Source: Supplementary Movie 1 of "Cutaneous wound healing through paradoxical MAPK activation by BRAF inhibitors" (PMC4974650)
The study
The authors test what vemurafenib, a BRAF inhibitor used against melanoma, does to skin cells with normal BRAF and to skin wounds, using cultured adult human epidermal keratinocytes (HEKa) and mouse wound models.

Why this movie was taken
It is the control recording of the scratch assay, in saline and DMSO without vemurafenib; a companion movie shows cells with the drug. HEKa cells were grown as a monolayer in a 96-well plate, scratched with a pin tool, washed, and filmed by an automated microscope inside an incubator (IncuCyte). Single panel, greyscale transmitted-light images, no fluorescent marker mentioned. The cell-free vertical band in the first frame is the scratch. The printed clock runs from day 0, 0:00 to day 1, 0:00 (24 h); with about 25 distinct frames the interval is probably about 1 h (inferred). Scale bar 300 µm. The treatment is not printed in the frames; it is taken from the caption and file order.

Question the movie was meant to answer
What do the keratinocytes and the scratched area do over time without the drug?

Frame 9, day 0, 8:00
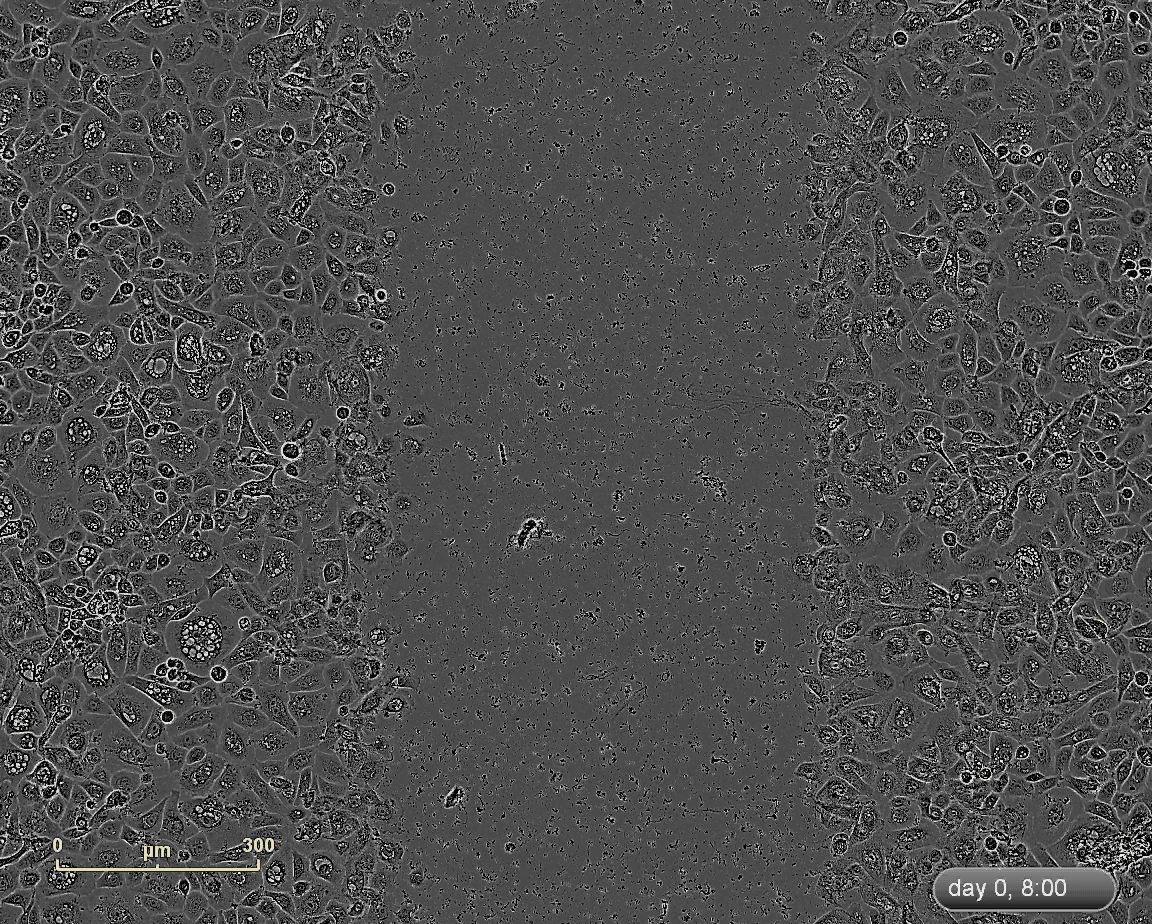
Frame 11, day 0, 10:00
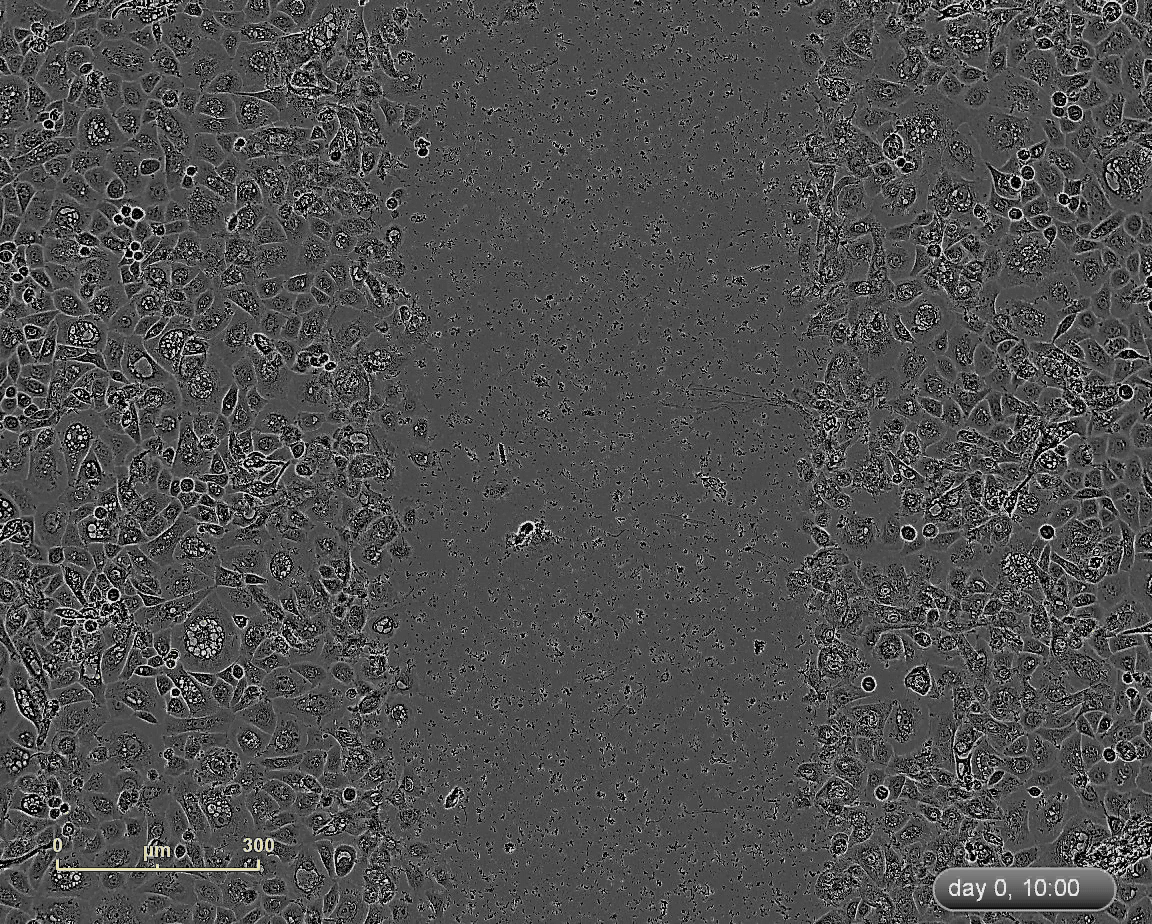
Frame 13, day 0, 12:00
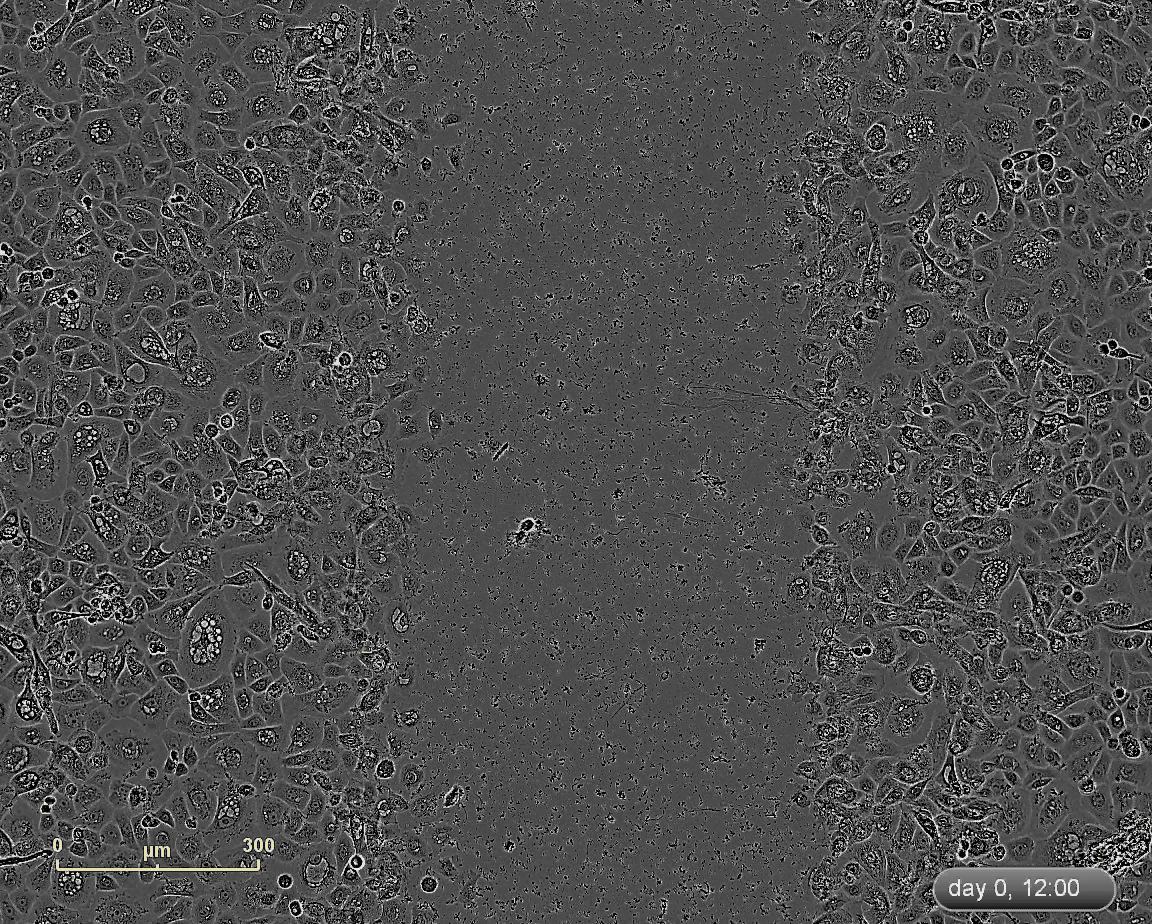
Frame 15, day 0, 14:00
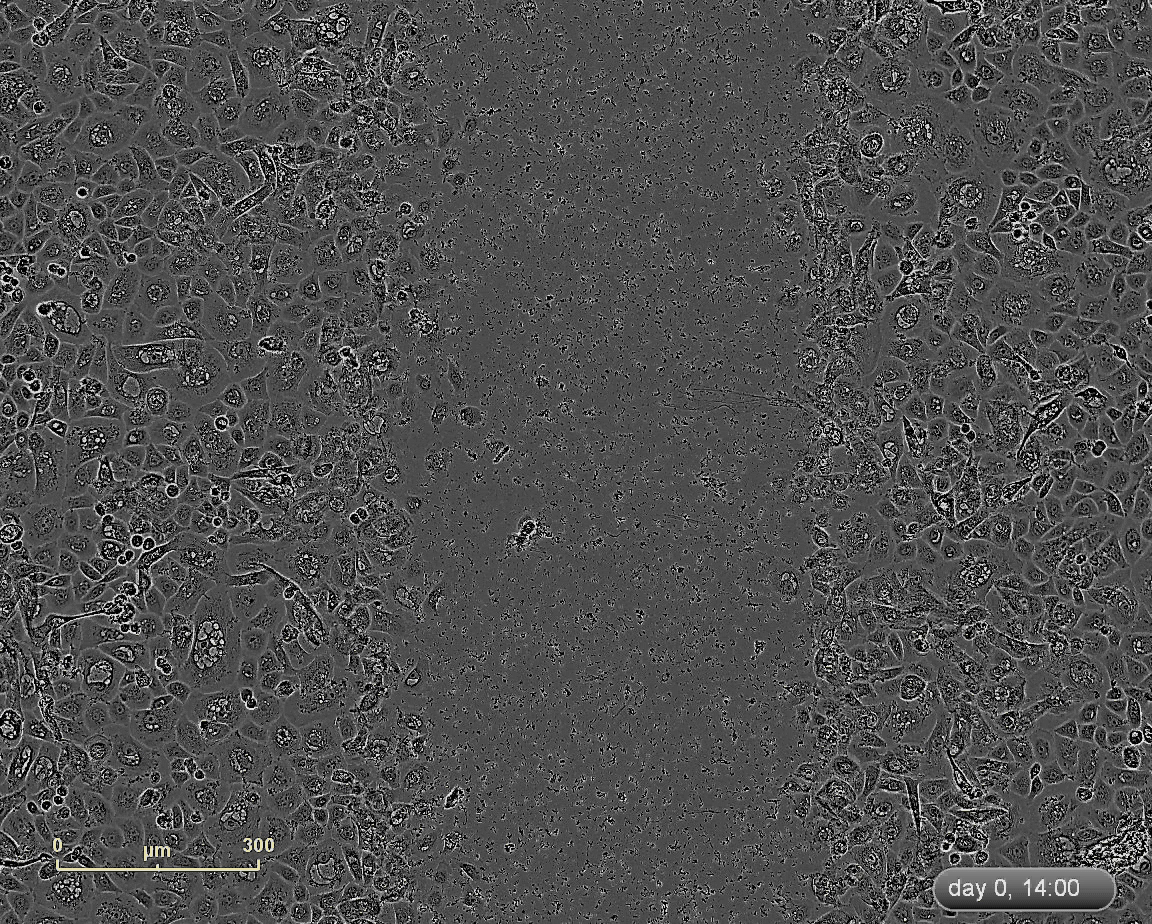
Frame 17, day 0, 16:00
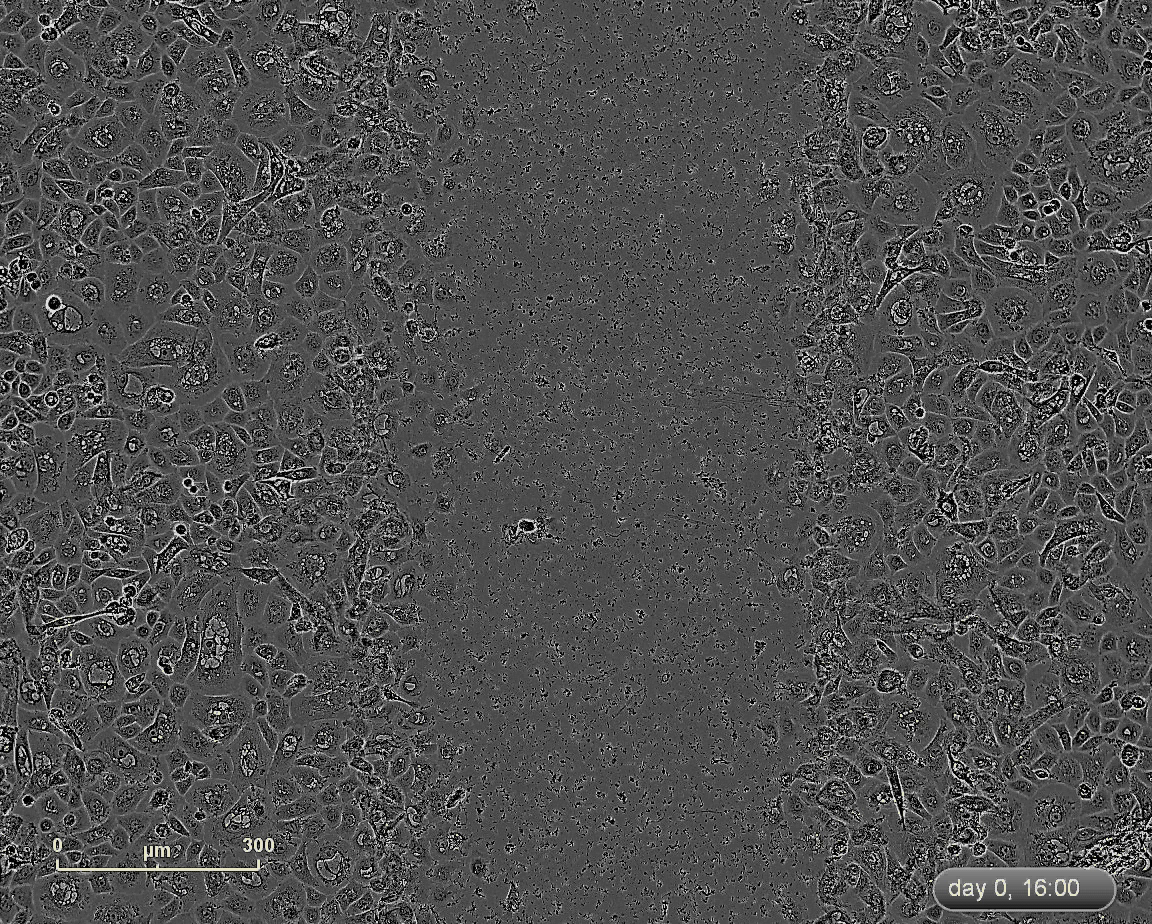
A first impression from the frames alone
Elongated cells gather into long-lived star-shaped foci, and one seems to become a whorl. Seen: around 8:00-9:00 narrow, bright-edged cells meet at one point with processes pointing outward. A dense cluster of overlapping elongated cells stays within a few tens of µm of that place for about 15 h. By 22:00-23:00 its outlines look curved and concentric rather than radiating. Comparable clusters persist in the upper left sheet from about 13:00 and on the right from about 17:00, while ordinary cells around them keep exchanging neighbours. The notes described shuffling without a common direction and missed these fixed points. Established: crowded elongated cells can align locally, and where orientations conflict they form defects that may pile up or extrude cells; keratinocytes can also stratify. Inference: the foci may be sites of local contraction, layering or early stratification, taking cells out of the forward advance. A dying or strongly adhesive cell at the centre is a simpler cause.

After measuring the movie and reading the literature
Small clumps of overlapping skin cells persist
In one untreated sheet of human skin cells, 2 of the 12 longest-lasting bright spots are clear clumps of converging narrow cells that last about half a day, but such spots last no longer than other features of this slow sheet, and one clump's brief change from star-like to curved is no bigger than chance allows.

What counts against the finding comes first. The same tracker that follows bright-edged clumps for 8 h or more (11 tracks) follows smooth flat areas (13) and rough-textured areas (11) just as long. Clumps do outlast position-shuffled frames, 12 against 0.03, but any landmark in this slow sheet would. Of the 12 longest tracks, 2 are clear clumps of converging narrow cells and about 3 more are arguable; the others are vacuolated cells, rounded cells or single bright cells. So one of the reader's refuting conditions, foci no more stable than other features, is largely met.

The clumps themselves are real. At the main site, two or three bright-edged cells point to one place at 8:00-10:00, beside a rounded cell; they overlap by noon, a spindle cell joins, and a group of about three or four remains to the end. The upper-left site is a star of four or five narrow cells around a small round body in most of frames 15-25. The right-hand site is a dense clump, not a star.

The star-to-whorl change is partly supported. My first test, centred on the brightest pixel, saw nothing. Centred by eye, the index goes from about +0.3 (radial) to -0.28 (concentric) at 22:00-23:00, then returns to zero at 24:00. Yet with the same freedom to search, this switch is only at the 42nd or 84th percentile of the sheet, depending on radius. It is seen, but chance reshaping of a few cells would produce it.

The cause is untested. Patchy overlap, perhaps early multilayering, in a crowded culture is the simplest reading, with overlapping outlines here and clumps in 1 of 1 other movie, though those are shorter-lived. A rounded cell may hold the upper-left star; a detector meant to test this failed its own control. Inward drift is under 1 µm per hour and poorly matched. Whether foci remove cells from the advance was not measured.

The source paper analyses scratch covering only. Supplementary Figure 2 shows this same field at low resolution without marking any foci; Supplementary Figures 3 and 4 show other assays. The nearest opened paper films adhesion-dependent dense patches in HaCaT sheets. What remains new is small: few-cell clumps in primary adult keratinocytes within a day of scratching, two clear cases in one well. Z-stacks with nuclear, involucrin and caspase-3 staining at tracked foci and matched flat regions would decide it.

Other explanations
1. A rounded, dying or extruded cell at the centre gathers its neighbours. For: rounded body at the upper-left star in most of frames 15-25 and beside the main focus in frames 9-10; rounded cells also sit in some other long tracks. Against: at the main focus it is no longer round by frame 11 while the clump goes on. Selecting bright edges also selects rounded cells. A rounded-cell detector to compare with random places failed its positive control (it scored the visible upper-left body 0.32 and 0.22), so its result is not counted. About 22%.

2. Orientation defects (aster, whorl). For: with centres placed by eye, the main focus goes from radial to concentric (+0.29 to -0.28), as the reader said. Against: the switch is at the 42nd-84th percentile of search-matched places, lasts about two frames in its clearest form and is gone by frame 25; sheet mostly polygonal. Not excluded; no full defect map was made. About 8%.

3. Active local contraction. For: inward drift at 3 of 3 foci. Against: under 1 µm/h, 1-2 spreads from random, poor matching, chosen centres. About 7%.

4. Imaging artefact. Against: distinct frames, drift within about 2 px, individual cells visible. About 3%.

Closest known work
PMC11258421 (opened, passages): nearest. Phase-contrast time-lapse of HaCaT keratinocytes that first move randomly, then form high- and low-density areas, needing adherens junctions and myosin II; starvation, which induces the pattern, enhances stratification. Same: spontaneous dense patches in an unlabelled keratinocyte sheet. Differs, and all that is left as new: small few-cell clumps of narrow cells in primary adult keratinocytes within 24 h behind a scratch (2 clear cases, one well).

PMC13768340 (opened): dispersed nucleation and growth of multilayers, mainly MDCK.
PMC3441704 (opened): primary human keratinocytes in EpiLife, multilayering or released cells at confluence; no tracked foci.
PMC9319359 (opened): domes in canine atopic keratinocytes, static images.
PMC10019763 (opened): myoblast and RPE1 bilayers start at stationary orientation defects; not shown here.
PMC5390311 (opened): contractility in confluent keratinocytes; background.

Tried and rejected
My first geometry test, centred on the brightest pixel, found no radial or concentric order; it failed to find visible patterns because it was off-centre, so hand-centred and search-matched tests replaced it. A first version of that test returned no output. Fine-scale tracking fragments clumps. The position-shuffle null is too easy in a slow sheet; matched feature classes replaced it. Clump-area growth was uninformative (threshold too high). Patch similarity on gap debris gave only 0.34, so it is weak. Rounded-cell detector failed its positive control. Nuclei and layers cannot be counted reliably in these images.

